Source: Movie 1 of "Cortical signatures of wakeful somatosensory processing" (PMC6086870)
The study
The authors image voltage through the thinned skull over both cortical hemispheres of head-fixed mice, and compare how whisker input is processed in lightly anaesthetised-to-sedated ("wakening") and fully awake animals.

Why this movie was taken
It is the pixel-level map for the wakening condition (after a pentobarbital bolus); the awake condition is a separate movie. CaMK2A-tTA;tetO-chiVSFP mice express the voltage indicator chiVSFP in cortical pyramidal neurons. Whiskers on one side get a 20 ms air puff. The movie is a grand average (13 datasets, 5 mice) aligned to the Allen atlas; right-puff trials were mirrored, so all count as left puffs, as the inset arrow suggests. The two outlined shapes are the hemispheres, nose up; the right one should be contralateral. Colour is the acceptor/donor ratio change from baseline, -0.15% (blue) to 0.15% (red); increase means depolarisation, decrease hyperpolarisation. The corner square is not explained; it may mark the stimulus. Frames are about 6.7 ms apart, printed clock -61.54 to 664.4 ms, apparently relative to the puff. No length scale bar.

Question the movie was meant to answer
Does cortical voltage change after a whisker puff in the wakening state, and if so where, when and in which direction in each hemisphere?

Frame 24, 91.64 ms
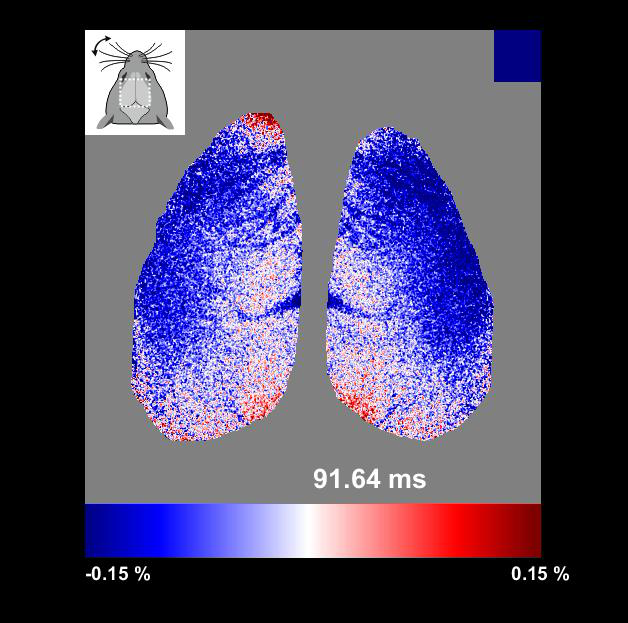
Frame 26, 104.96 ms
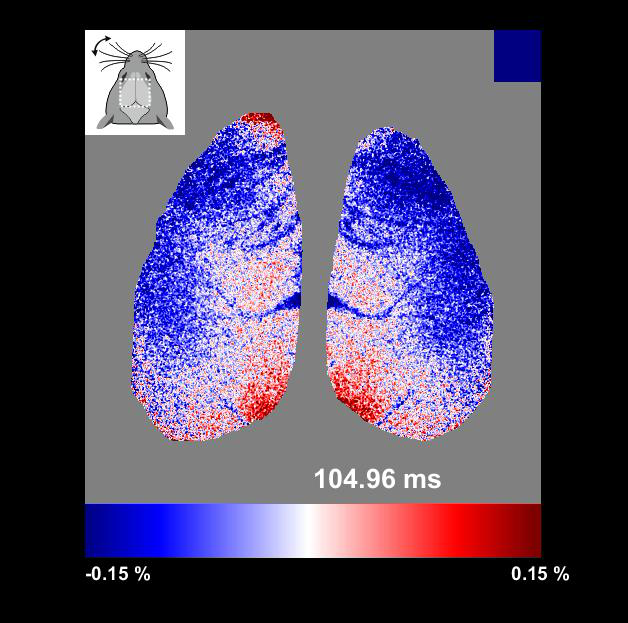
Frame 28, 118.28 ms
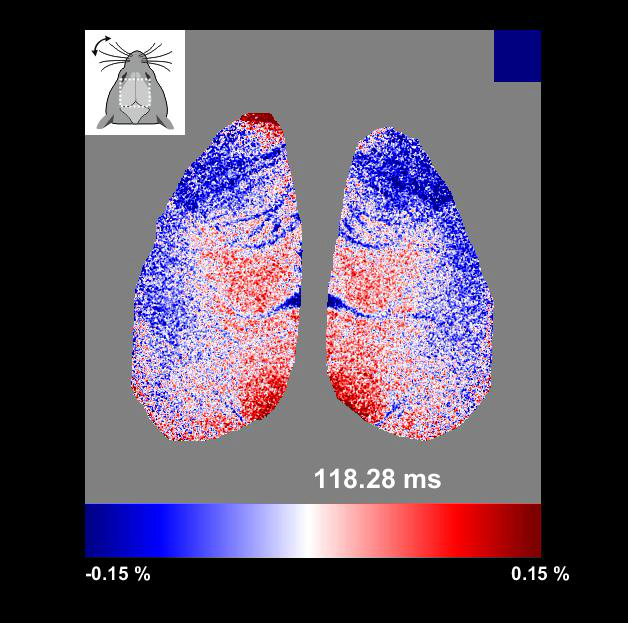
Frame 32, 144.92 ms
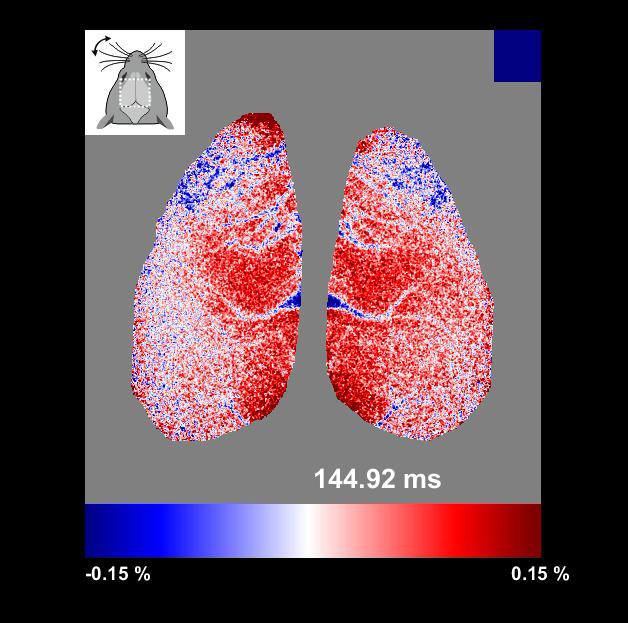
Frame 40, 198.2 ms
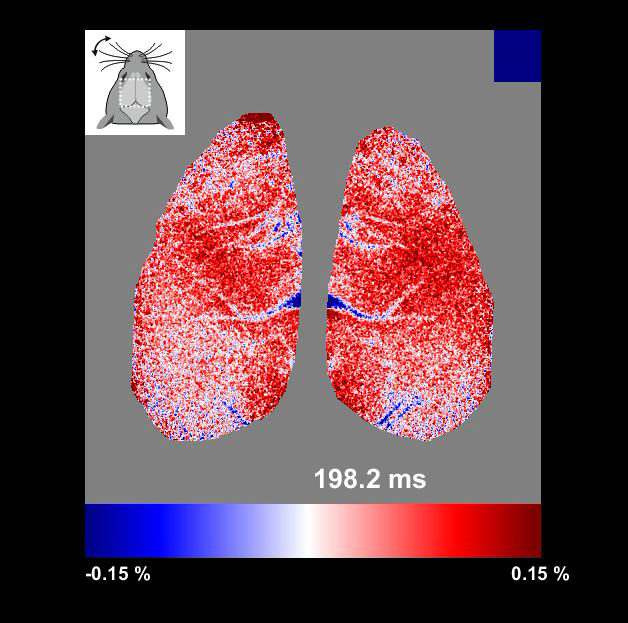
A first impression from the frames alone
A medial-to-lateral recovery front sweeps back over hyperpolarised cortex, and it is slower on the less hyperpolarised left side. Seen: the first response runs lateral to medial (25-45 ms). Recovery runs the other way, starting beside the midline on both sides near 110-120 ms. It reaches right lateral cortex by about 130-185 ms, while left lateral cortex is still weak near 200 ms. The right side was more deeply hyperpolarised yet recovers first, so recovery is not simply passive decay from a deeper trough. Inference: a travelling return of recurrent activity from a medial site, speeded on the right by thalamic rebound or by facilitation left by the first volley. Alternatives are delayed, area-specific movement or arousal input, or averaging of single-trial state changes.

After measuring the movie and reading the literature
Cortex recovers midline first after a whisker puff
After a whisker puff in sedated mice the average brain surface signal dips everywhere at nearly the same moment and then recovers, near the midline first and at the sides last, but this looks more like areas rebounding in two steps and by different amounts than like a wave sweeping outwards.

The tests that would decide this, single trials per mouse before mirroring and separate donor and acceptor maps, cannot be run on these files. Everything below concerns one pooled average of 13 datasets; the area movie repeats the same data.

After a whisker puff in sedated mice, contralateral barrel cortex depolarises, then the whole dorsal cortex swings negative and rebounds. The first reader saw recovery sweep outwards from the midline and reach the more hyperpolarised right side first.

The moving zero line is real. At barrel level it runs from about 103 to 149 ms on the left and 105 to 132 ms on the right, and zero time rises with laterality across 15 areas on both sides. It begins in retrosplenial and visual cortex near 93-99 ms, earlier and further back than described.

The right-side lead is narrow. Right is both deeper and earlier by more than a frame in 4 of 15 area pairs, all lateral sensory. At half-recovery it leads by more than a frame in 1 of 15, and at steepest rise in 0 of 15. What differs is rebound size, larger on the right in 14 of 15. In the paper's two example sessions from one mouse, one shows the opposite order.

A moving zero line need not be a wave. The trough falls at 78-92 ms in 30 of 30 samples. Steepest rise forms two groups, 8 samples at 92-95 ms and 22 at 113-126 ms, although zero-crossing in the second group spans 112-171 ms. Two fixed maps reproduce 93% of zero-time variance. Against this, half-recovery is also later laterally, steepest rise still shifts 0.41-0.61 ms per ms of zero time across areas, and two maps can fit 77% of a simulated wave's timing. A weak true delay therefore survives. I infer a synchronous hyperpolarisation and a two-step rebound; its cause is untested.

Averaging complicates the picture: contralateral hyperpolarisation fades over a session while ipsilateral partly persists. Awake-like signal improves the fit but does not predict the right lead. Vessel-shaped signals accompany the medial reds. Donor and acceptor are opposed at the contralateral barrel trough, but this is not shown medially.

The source paper plots the order of recovery and the crossing traces without describing them. Off-period and rebound is a known response, and two-source mimicry of waves is known in MEG. The finding is visible in print and mostly ordinary; its travelling-wave and thalamic readings are not supported.

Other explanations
1. POOLING OF CHANGING BRAIN STATES, about 50% as a contributor (overlaps the best explanation).
For: contralateral barrel trough falls from about -0.28% to about 0 over trial bins while ipsilateral stays about -0.06 to -0.09 (Fig. S5B, by eye); Fig. S2 shows the same trend with wide dataset scatter; dataset rebounds scatter (Fig. S3). Awake map plus one rank-1 term: residual 18.2% to 11.7% at alpha 0.5; anteroposterior-flipped control 18.7%.
Against: explains 56% of zero-time variance, predicts no right lead (124 L, 125 R), and awake R-L is 0.008 at 171 ms when wakening R-L is 0.045.

2. TRUE TRAVELLING RETURN, about 15-20%.
For: ordered zero and half-recovery times; residual slope 0.41-0.61.
Against: synchronous trough (30 of 30), two-step steepest rise; laterality against steepest rise is weak (rho 0.49 R, p=0.06; 0.41 L, p=0.13).

3. THALAMIC REBOUND OR FACILITATION on the right, about 10% as cause of the lead.
For: larger right late signal in 14 of 15 pairs; off-period then rebound is known.
Against: no right lead in steepest rise (0 of 15), one example session is opposite. Thalamus untested.

4. MOTION, HAEMODYNAMICS OR AROUSAL, 20-25% as contributor to the early medial signal, 5% for everything.
For: vessel-shaped negatives appear with the medial reds; the midline wedge stays near -0.1 while its surround turns positive; motor reactions not excluded by the authors.
Against: donor and acceptor move oppositely at the contralateral barrel trough in Fig. 1E. By eye both are near or below baseline at the late rebound there, so that rebound is less clearly anticorrelated. Not shown for medial cortex.

5. ONE SHARED TIME COURSE with local gain, under 5%: rank 1 fails.

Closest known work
PMC6086870 (source, opened): nearest. Same data; the order of recovery and the trace crossing are plotted (Figs 3B, 4B, 5B, S4) but not described. Left as new: only the measurement that trough and steepest rise are near-synchronous or two-step while zero-crossing is graded.
PMC10328504 (opened, passages): excitation, about 120 ms off-period, rebound after deep electrical stimulation in mice, thalamic bursting inferred. Same response type; differs in stimulus, in being strongest awake, and in having no cortex-wide optical map.
PMC5401891 (opened, passages): barbiturate-to-awakening voltage imaging, spontaneous motifs S to V, S to RS, V to M. Same kind of preparation; spontaneous, and no post-puff medial-to-lateral recovery in the passages read.
PMC7615062 (opened, passages): MEG travelling waves explained by two discrete sources. Same logic; other species and signal.
PMC11116703, PMC8055070 (abstract openings only): retrosplenial activity under anaesthesia; delta-band waves with heterogeneous directions.
Searches cover titles and abstracts of open papers.

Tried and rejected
- Rank 1 (shared time course, local gain): gives one zero time everywhere.
- Rank 2 as proof against a wave: too weak alone, since it fits 77% of a simulated wave's timing.
- Awake map plus one hyperpolarising pattern as the whole story: beats a flipped control but misses the right lead and 44% of timing variance.
- Awake side difference as sole source of the right lead: fades too early.
- Clipping as the cause.
- Vessel-wedge comparison in the awake movie: the threshold picked a 4,099-pixel late negative region, not a vessel; not used.
- The awake-to-wakening warp is a rough row-wise stretch. Area samples in a check are 5x5-pixel medians at hand-listed centres; VISrl, tr/VISa and VISl/al names are approximate.

